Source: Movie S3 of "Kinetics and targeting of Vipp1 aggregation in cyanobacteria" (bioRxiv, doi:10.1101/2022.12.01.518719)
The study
The authors follow Vipp1, a protein involved in maintaining and repairing thylakoid (photosynthetic) membranes, in living Synechococcus sp. PCC 7002, during growth and after precisely placed laser pulses. The strain carries an added Vipp1-superfolder GFP gene besides the native Vipp1.

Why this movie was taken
To compare two laser wavelengths within one cell. A single cell without GFP puncta, on an agar pad, received a 2 ms laser pulse at each of two points: 405 nm (absorbed by chlorophyll) at the top and 640 nm (absorbed by phycobilin) at the bottom. It was then imaged by confocal microscopy. Single overlay panel: phycobilin fluorescence red (includes some chlorophyll signal), chlorophyll blue, Vipp1-GFP green; red plus blue looks magenta. Frames are 3 min apart. The file has 14 frames; the text gives 42 min in total, so the exact time of each frame is unsure. No clock or scale bar is visible in the frames supplied.

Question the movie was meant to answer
Does the distribution of Vipp1-GFP or of pigment fluorescence change after the pulses, and if so where and when, and does wavelength matter?

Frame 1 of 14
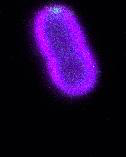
This cell is a rod-shaped cyanobacterium whose thylakoids lie as a layered sheath beneath the envelope, around a cytoplasm that holds the DNA and carboxysomes. Chlorophyll sits in the photosystems within these membranes, and phycobilisomes on their surface pass light energy to it. The two pigments overlap in a bright peripheral band, which runs around both poles with about equal signal, a little weaker than along the flanks. The weaker signal in the centre is probably mostly out-of-focus thylakoid light. A shallow waist at mid-cell suggests early division.

Vipp1 belongs to the ESCRT-III superfamily (PMC8281802). In other work it assembles into rings, rods and carpets on membranes (PMC11919686), and exchanges between a diffuse pool and local puncta (PMC6882379). The experiment asks whether a brief, local overload of light or heat recruits it, and whether it matters if chlorophyll (405 nm) or phycobilin (640 nm) absorbs the pulse.

Vipp1-GFP is mostly faint and dispersed, but a compact patch is enriched at the upper pole, the 405 nm end; the 640 nm pole has none. This image is an exact copy of the file's closing one, so it cannot show the cell before or just after the pulses, and says nothing about when the patch formed.

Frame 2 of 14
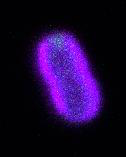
Vipp1 is already enriched at the 405 nm pole in this first usable time point, as a soft haze about three to four times brighter than the diffuse Vipp1 elsewhere in the cell. It reaches slightly inward from the tip and has no sharp core. Early recruitment after the pulse would look like this, but the background says the cell was chosen for lacking puncta and no earlier image is available, so a pre-existing polar pool cannot be excluded. The 640 nm pole shows no such enrichment.

The pigmented membrane is weaker at both ends of the cell. Phycobilin signal at each tip is only about 70% of that along the flanks, and it is as low at the 405 nm pole as at the 640 nm pole; chlorophyll signal is lower at both tips too. Because the two poles match, this does not point to phycobilin being bleached selectively by 640 nm light. Both pulses may have bleached some pigment, or the strongly curved ends may lie partly outside the optical section.

The previous image is a copy from the file's end, so the differences from it are not changes made by the cell in one interval.

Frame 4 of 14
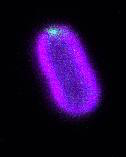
Vipp1 is now concentrating into a distinct focus at the 405 nm pole. Over two successive frames, about 6 min, the haze of frame 2 becomes a compact spot near the tip, slightly off the cell's long axis. The amount of Vipp1-GFP held there, above the diffuse level, rises by roughly 60–80%, so this is a net gain and not just a tightening of what was present. Over the last step the diffuse signal in the rest of the cell falls by about a quarter, as expected if the cytoplasmic pool feeds the focus, although whole-image brightness also varies between frames. Growth this gradual fits diffuse Vipp1 being captured and assembling at a local membrane site, and strengthens the case for recruitment after the pulse. The flanks keep the same width, so general refocusing is an unlikely cause. The membrane under the focus has about the same balance of phycobilin and chlorophyll as the opposite tip, so phycobilisomes are not selectively missing there.

Both tips gain a little pigment signal together, by about 10%, and no Vipp1 has gathered at the 640 nm pole. The equal rise at both ends argues for a shared cause, such as the curved poles coming slightly more into focus or similar recovery at both sites, and not for a response specific to phycobilin.

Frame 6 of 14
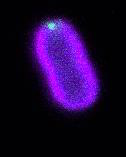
Vipp1 stays assembled at the 405 nm pole, and the amount held there is steady to within about 6% over these 6 min, so recruitment has reached a plateau. Inside that stable total the focus moves: it first dims and shifts along the pole, further from the cell's long axis, by about a tenth of the cell's width, leaving haze behind. It then reappears as a bright, rounder spot near its original place. The flanks barely move in relation to it, so cell drift alone does not explain this. A single assembly may be wandering along the membrane, or neighbouring small assemblies may be gaining and losing Vipp1 in turn; changing focus could favour one over the other. The steady total fits local capture, with Vipp1 redistributing within the captured pool.

The thylakoid membrane beneath the spot still gives phycobilin and chlorophyll signal in the same proportion as at the opposite tip, so there is no sign that this site has lost one pigment.

The 640 nm pole still recruits no visible Vipp1. Its pigment band and that of the 405 nm pole remain alike, so the asymmetry between the poles lies in Vipp1 and not in pigment.

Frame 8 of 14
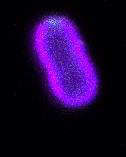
The Vipp1 assembly at the 405 nm pole is shrinking. Its bright core dims strongly within one 3 min step and a little more in the next, leaving a faint, broader haze. The amount of Vipp1-GFP held there falls by about 40% over the two steps, so Vipp1 has left the imaged site and has not merely spread out along it. The thylakoid flanks stay as narrow as before, so general defocus is unlikely, though a small assembly could have slipped above or below the optical section. If the loss is real, part of the assembly probably came apart into smaller oligomers that rejoined the diffuse pool; spread through the whole cell, that amount would be too little to see. In other work on a related cyanobacterium, Vipp1 puncta near curved thylakoids are short-lived in moderate light and more stable in strong light (PMC6882379).

What persists is Vipp1 enrichment at this pole, at about the level of the first haze.

Pigment signal reaches a little further around both tips, equally, so it cannot be taken as thylakoid repair at the 405 nm site. The 640 nm pole still shows no Vipp1 focus.

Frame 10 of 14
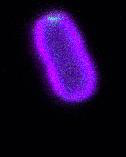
Vipp1 partly regathers at the 405 nm pole. Over two 3 min steps the weak pool regains about a fifth of its signal and ends as a short, narrow patch lying along the cell end. It holds only about 70% of the Vipp1 present when the focus was brightest, so this is a modest recovery and not a second full recruitment. Gain at the same pole fits something there, probably altered membrane, still capturing Vipp1 while part of the earlier assembly has been released. The elongated shape would fit assembly along a membrane edge, or several small assemblies side by side that the microscope cannot separate. A small shift of the optical section could produce a change of this size, so both the earlier loss and this regain may be exaggerated.

The membrane beneath the patch gives phycobilin and chlorophyll signal in nearly the same proportion as the opposite tip, so phycobilisomes are not selectively lacking here. The pigment bands of the two tips match, with no local gap and no local repair to be seen. The 640 nm pole recruits no visible Vipp1, so the difference between poles persists.

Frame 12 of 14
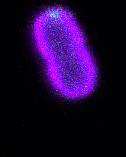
Vipp1 is held at a nearly steady level at the 405 nm pole. The total at this site changes by only about 5% over these 6 min, and the slight dimming and regathering of its core are close to the noise, so I cannot claim that the assembly loosened and re-formed. A stable amount after the earlier loss suggests that capture and release are now about balanced, or that a smaller assembly simply remains in place. Live images of a single section cannot separate these.

The thylakoid band now gives more signal around this tip, but the band at the 640 nm pole has brightened by the same amount. A change shared by both poles, while the flanks keep their width, fits the curved ends coming more fully into the optical section, or pigment recovering similarly at both sites. It is not evidence of Vipp1-driven repair, because only one of these poles holds Vipp1.

The few isolated specks at the 640 nm pole are about as small as the noise and do not form a Vipp1 patch, so the difference between poles remains.

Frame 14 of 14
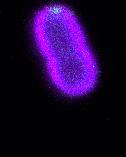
Vipp1 stays enriched at the 405 nm pole to the end. The site holds a steady amount for one more step, then loses about a quarter of it in the last 3 min while the core keeps its brightness, so the patch becomes smaller against the cell edge without gathering more Vipp1. The diffuse signal falls in the same step, so a slight change in focus or image brightness may contribute. Enrichment lasting to the end supports a persistent capture site, probably altered membrane, although one section cannot show what holds Vipp1 there.

The pigment band beneath the patch does not thin measurably, and signal at the two tips is the same. Thylakoid repair is not visible in this movie.

The 640 nm pole keeps a continuous band and gathers no Vipp1; the lone bright speck on the nearby flank appears in one frame only and is probably noise. In this cell, then, the response is confined to the 405 nm end. Chlorophyll excitation may cause the damage, but 405 nm light is also absorbed by carotenoids and flavins, delivered doses may differ, and without a clear pre-pulse frame a pre-existing polar difference remains possible.

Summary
Thylakoids containing chlorophyll line this cell, and phycobilisomes on their surface harvest light. Vipp1 moves between a diffuse pool and assemblies at membranes.

Frame 1 is an exact copy of frame 14, so the file holds 13 distinct time points spanning 36 min and no image from before the pulses. I count from frame 2; its delay after the pulses is unknown.

At 0 min Vipp1 formed a haze at the 405 nm pole. By 6 min (frame 4) a bright focus held roughly 60–80% more Vipp1, and the amount stayed level to 12 min (frame 6) while the focus shifted along the pole and back. By 18 min (frame 8) about 40% had gone. A modest regain followed, nearly steady from 24 to 33 min (frames 10–13), and a smaller compact patch remained at 36 min (frame 14). The 640 nm pole gathered no visible Vipp1. Pigment signal at both tips began low and rose together. Capture at altered membrane is my inference.

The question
The movie answers it partly. Vipp1 distribution changes at the 405 nm pole only: one main rise, a partial loss and a lasting residue. The 640 nm pole shows no Vipp1 focus in any frame. Pigment does not distinguish the wavelengths: phycobilin signal at both tips climbs by about 30% over the movie, equally, while the flanks stay level. This could be a slow change in focus or tilt, or similar recovery at both sites.

Wavelength therefore seems to matter for Vipp1 in this cell. In the companion cell given only 405 nm pulses (Movie S4), Vipp1 is dispersed in the first frame, gathers at one pole by the next, then declines there as a second focus appears at the other pole. That supports recruitment by 405 nm light and shows that, in that cell, both poles could recruit Vipp1. One cell with no pre-pulse frame and unknown absorbed doses still cannot prove a wavelength effect.

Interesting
1. Vipp1 recruitment overshoots: the site gains Vipp1, then gives up about 40% within 6 min but stays enriched. Part of the assembly may be released while a membrane cue keeps holding the rest. Confidence is high for enrichment, moderate for the rise and partial loss, low for any later cycling, which is small and could be focus. Fast z-stacks would exclude focus effects, and FRAP would measure exchange.

2. Vipp1 gathers without a visible local pigment gap. Beneath the focus the phycobilin-to-chlorophyll ratio matches that of the opposite tip. The damage may be to membrane lipid or proteins, too small to see in pigment, or the pulse may act by heat. Confidence is moderate, as pigment channels overlap and the optical section is thick. Pre-pulse images, pulses at mid-cell or with poles swapped, and correlative electron tomography would test this.

3. Both poles regain pigment signal alike, though only one holds Vipp1, so this rise is unlikely to be Vipp1-driven repair. Phycobilisomes are mobile on thylakoids in other work (PMC5683893) and could refill a mild bleach, but focus is at least as likely. Confidence is moderate for the equal rise, low for its cause. Unpulsed control cells and dose-matched pulses imaged in z would separate these.

